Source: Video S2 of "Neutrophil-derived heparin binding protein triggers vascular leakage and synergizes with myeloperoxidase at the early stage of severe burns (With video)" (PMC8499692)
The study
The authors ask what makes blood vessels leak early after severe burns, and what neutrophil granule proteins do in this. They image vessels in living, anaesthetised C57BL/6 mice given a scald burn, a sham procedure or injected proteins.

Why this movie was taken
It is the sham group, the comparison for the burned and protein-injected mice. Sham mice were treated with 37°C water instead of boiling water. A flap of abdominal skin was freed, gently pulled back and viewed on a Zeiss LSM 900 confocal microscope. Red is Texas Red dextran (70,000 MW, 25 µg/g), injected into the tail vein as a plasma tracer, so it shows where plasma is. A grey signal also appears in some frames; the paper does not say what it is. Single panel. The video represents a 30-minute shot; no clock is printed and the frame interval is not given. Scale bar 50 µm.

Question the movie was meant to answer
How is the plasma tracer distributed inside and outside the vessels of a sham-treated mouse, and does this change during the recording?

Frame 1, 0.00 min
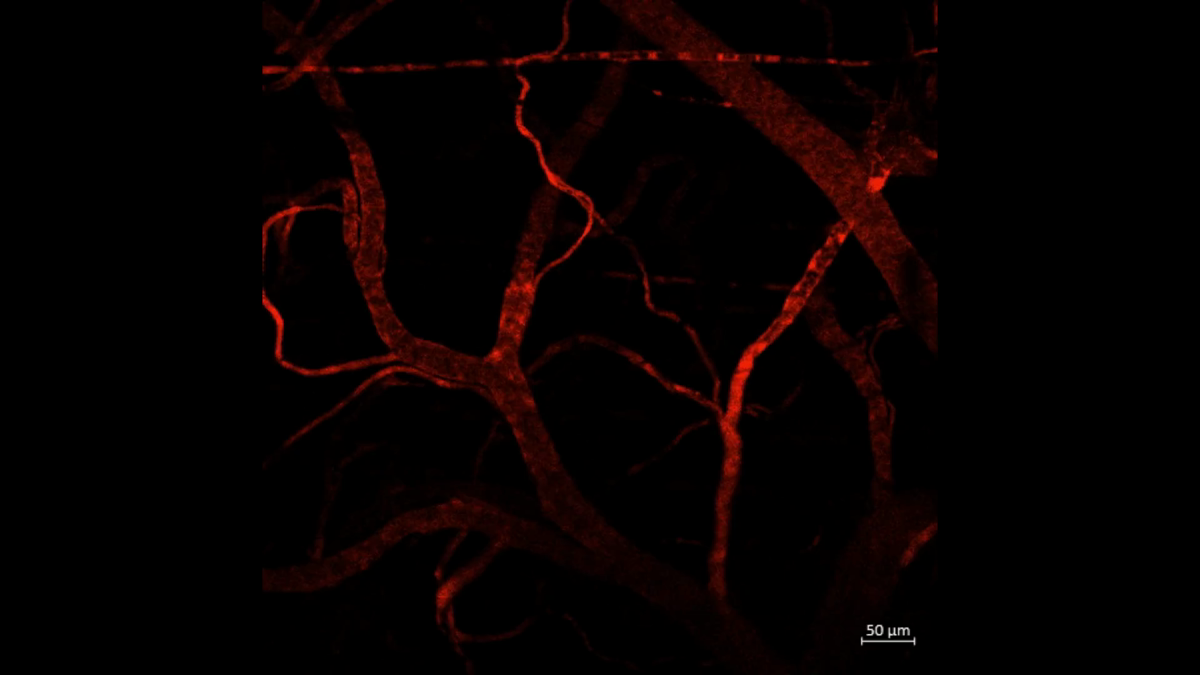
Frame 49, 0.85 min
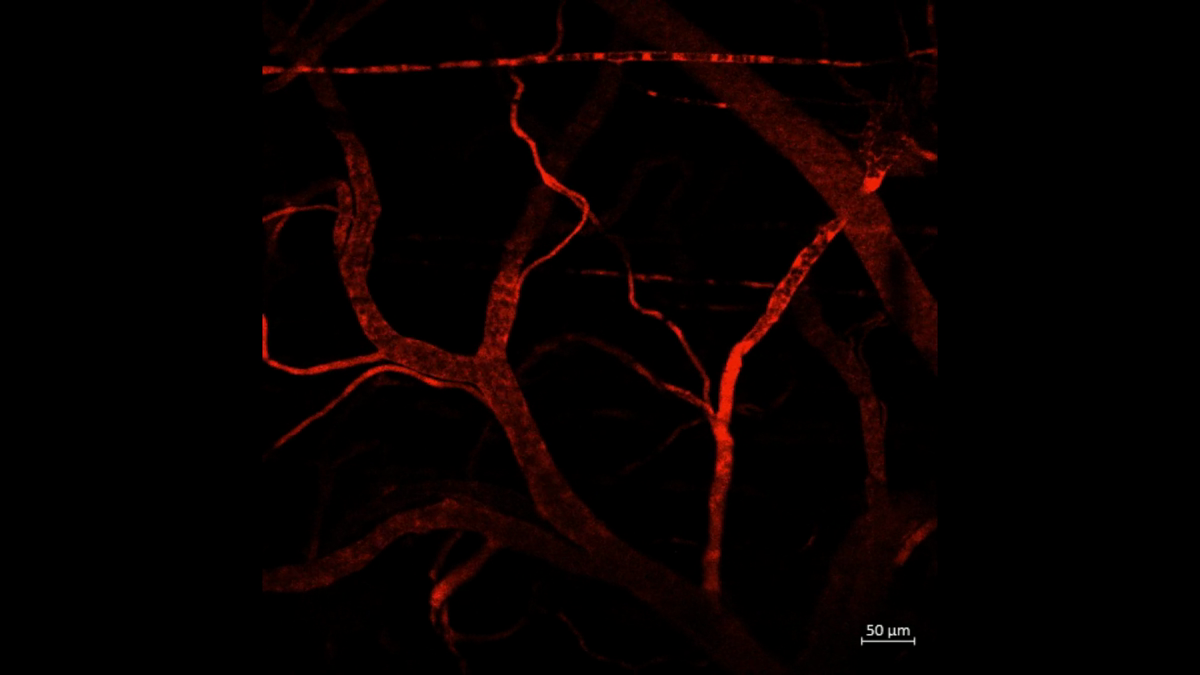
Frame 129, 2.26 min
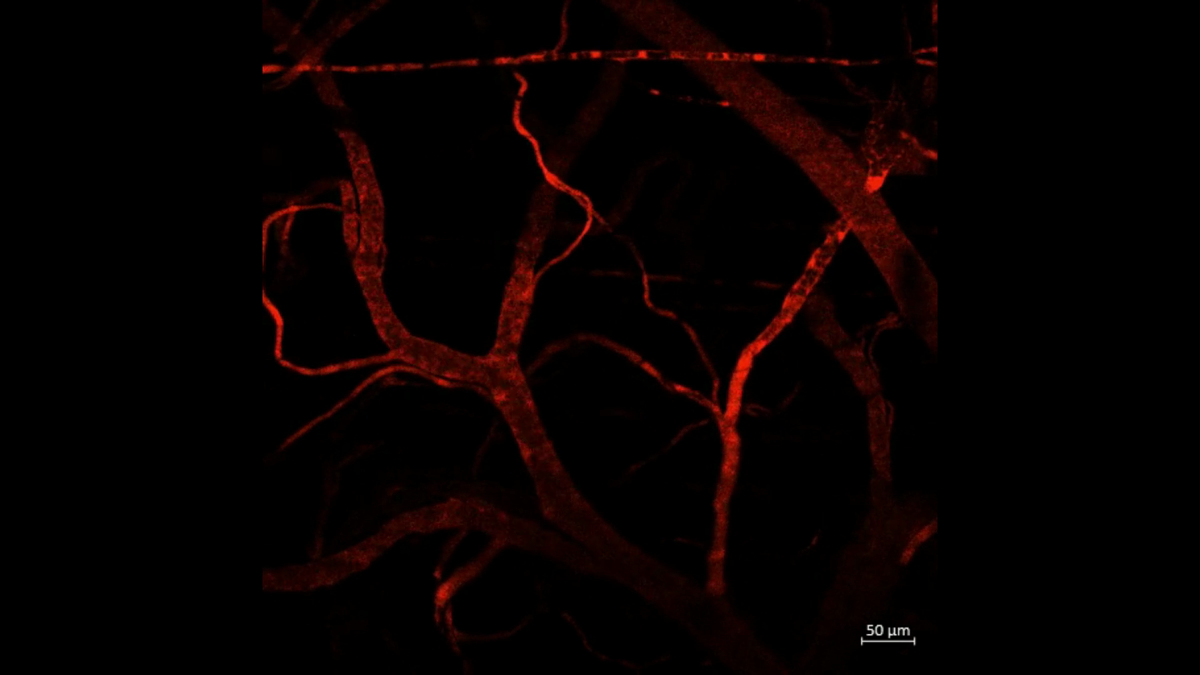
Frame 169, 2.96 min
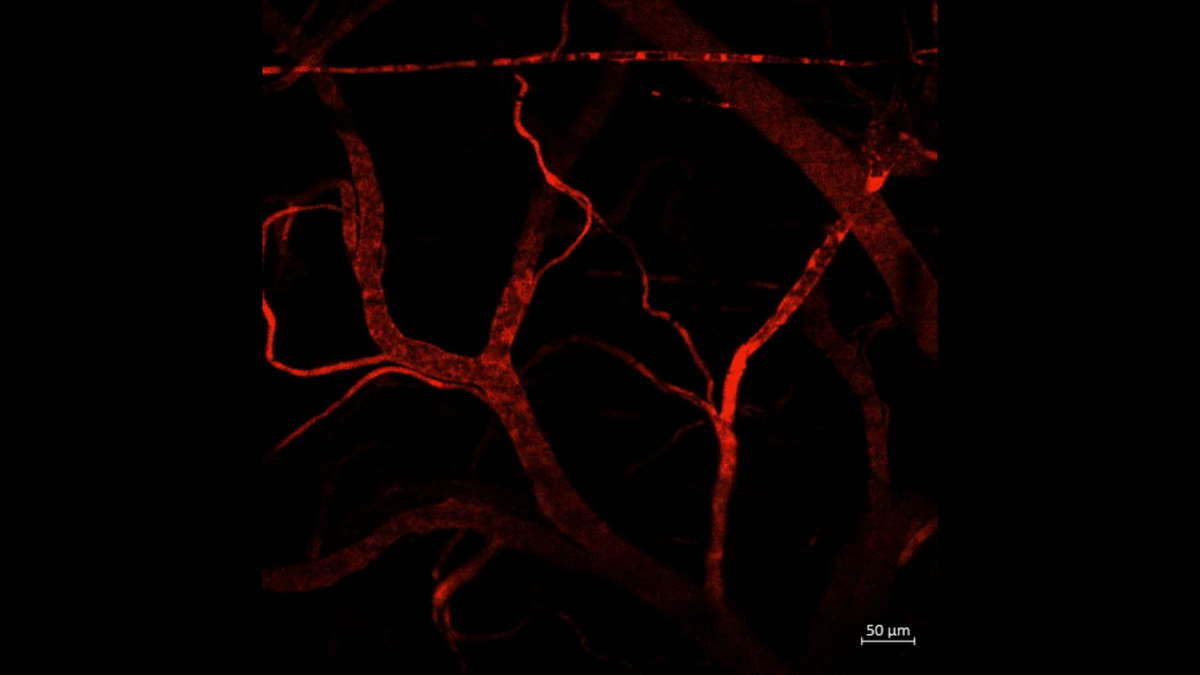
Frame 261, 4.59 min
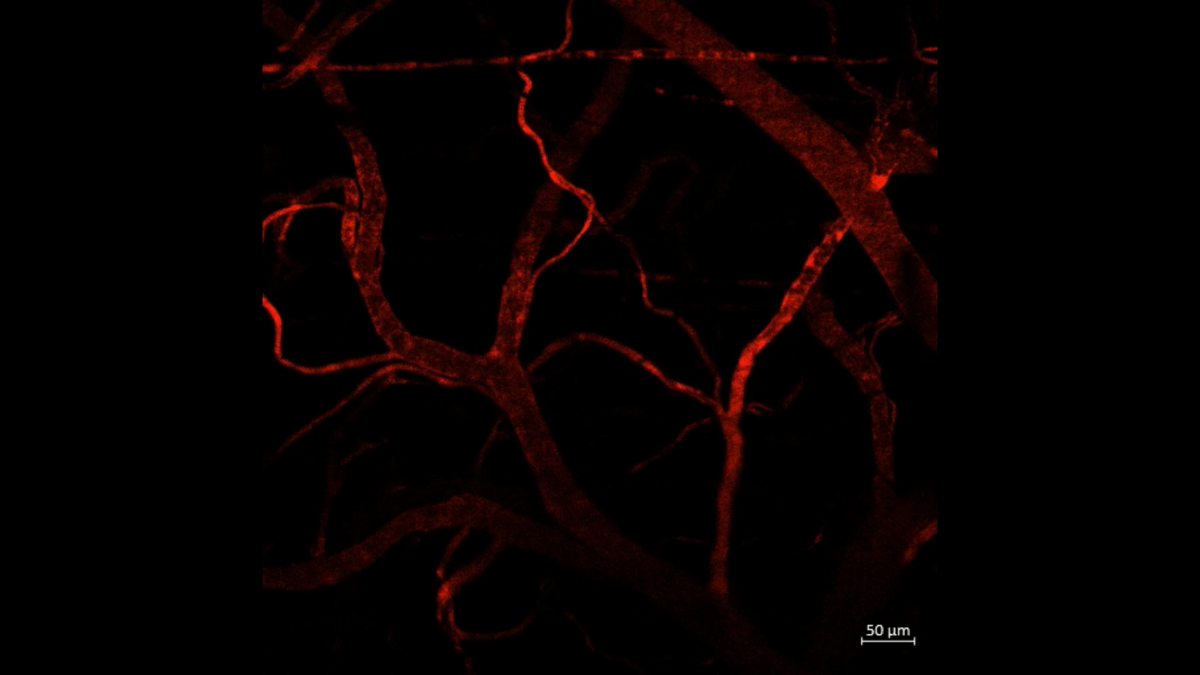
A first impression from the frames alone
Cells stay put in one vessel segment while the neighbouring trunk streams. Frames: rounded dark cells in the upper bright vessel keep their arrangement over many images and are seen again when focus recovers near 9.74 min. Mottling in the trunk is new in every image. Established: red cells exclude dextran, and red-cell shadows that stay fixed between frames are used elsewhere as a sign of stalls. Inference: part of the sham bed is poorly perfused, perhaps from traction, cooling, anaesthesia or adherent cells. This matters because sham is the comparison for burn: low flow and low pressure would themselves reduce visible leak. I am confident of the persistence and unsure of the cause.

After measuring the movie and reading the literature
Blood stands still in one sham-mouse vessel
In the single uninjured comparison mouse filmed, the blood cells in one surface vessel keep the same places for about half of the recording (30 of 61 images) while blood in the vessel beside it is replaced between images; why is not known.

What cannot be tested comes first: this movie has no cell label, no fast scan and no view before the flap was raised, and shows one mouse. It can show whether a pattern stays, not why.

Red cells exclude dextran (established), so in a flowing vessel imaged many seconds apart the dark pattern should be new each time. The file is one recording shown three times, as fluorescence, grey and merge, the views named in Fig. 2g. Each pass has 61 distinct images, probably 30 s apart if a pass is the 30-minute shot. The reappearance of the pattern in the merge is a copy.

Within the first pass the observation stands for one segment. Over 30 in-focus images the upper bright vessel keeps its pattern at mean r 0.91-0.95, with the worst of all tested pairs at 0.74; the trunk gives 0.23-0.28 and the right arm 0.22-0.31. At equal brightness the vessel changes 8-9% between images and the trunk 20-28%. Chosen dark spots stay dark in 98% of readings, against 45% in the trunk, though only four spots qualified. The contrast is not universal: the left arm is intermediate (0.42-0.47), and the large vessel falls from 0.79 to 0.51. After focus returns, the match to an early image is 0.77 and 0.62; between, it is inferred.

In one other vessel, the top capillary, four of four plasma gaps creep about 1 µm per image past a fixed mark, far below normal capillary flow (established).

The best reading is near-stasis in this segment beside moving blood. Adherent leukocytes in a perfused lumen are less likely because the plasma between bodies is also still, but leukocytes could be the plug. Wall cells are unlikely because the spots lie inside bright plasma.

The cause is open. Blunt separation, a 90-degree pull and chloral hydrate make a preparation effect plausible. Repetition was not established in the five other movies opened. That low flow hides leak was not tested.

Neither the passages read, the supplement text nor the six main figures report arrested flow in sham. Stationary red-cell shadows are an accepted sign of stalls, and obstructed skin capillaries are known. The finding is real but ordinary: a caution about one control movie and its clock.

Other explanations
1. Adherent leukocytes in a still-perfused vessel (about 10%). For: body size; S7 shows many Ly6G cells in sham vessels. Against: plasma between bodies is also unchanged, residual 8-9% at grey 20-150. Leukocytes may still be the plug. A Ly6G label is needed and absent.
2. Wall or extraluminal cells (about 5%). For: fixed place. Against: spots lie mid-lumen with bright plasma on both sides. No depth stack to test it fully.
3. Duplicate or blended frames: rejected, the trunk changes in the same images.
4. Outline or registration bias: possible in thin capillaries and smooth segments, which are not counted; null for the upper vessel is 0.29, not zero.
5. Noise hiding persistence in the trunk: rejected at matched grey level.

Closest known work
Nearest opened: PMC10495839, brain capillary stalls defined by red-cell shadows stationary over two or more frames and detected by correlation along the vessel. Same sign and test; differs in organ and vessel size.
PMC10473701 (opened): obstructed red-cell and dextran flow in mouse skin capillaries without a raised flap. Same phenomenon; differs in vessel size and context.
PMC8087980 (opened): resting rat muscle, stationary red cells for 10 s or more counted as non-flowing, fascia spared to limit disturbance.
PMC13681361, PMC8517006: search openings only.
Left as new: only that a similar stall is visible in one vessel of this paper's sham flap, unremarked. Eight searches found no report of it.

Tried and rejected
Merge pass as a repeat: it is the same recording. Mid and lower bright vessel as stalled segments: high r (0.7-0.9) but smooth texture and outline inflate it; not counted. Y base r 0.8: a parallel capillary was included; narrowed, 0.3-0.4. Thin capillaries above 0.9: shape dominates. S1 stub creep: zero shift measured. Lag-28 values in a check (0.96 and 0.46) came from one pair each; replaced by all-pair values. Uncontrolled dark-spot count: window minimum is lenient; replaced by a test with other vessels as control. 'All other veins stream': withdrawn, two are intermediate.

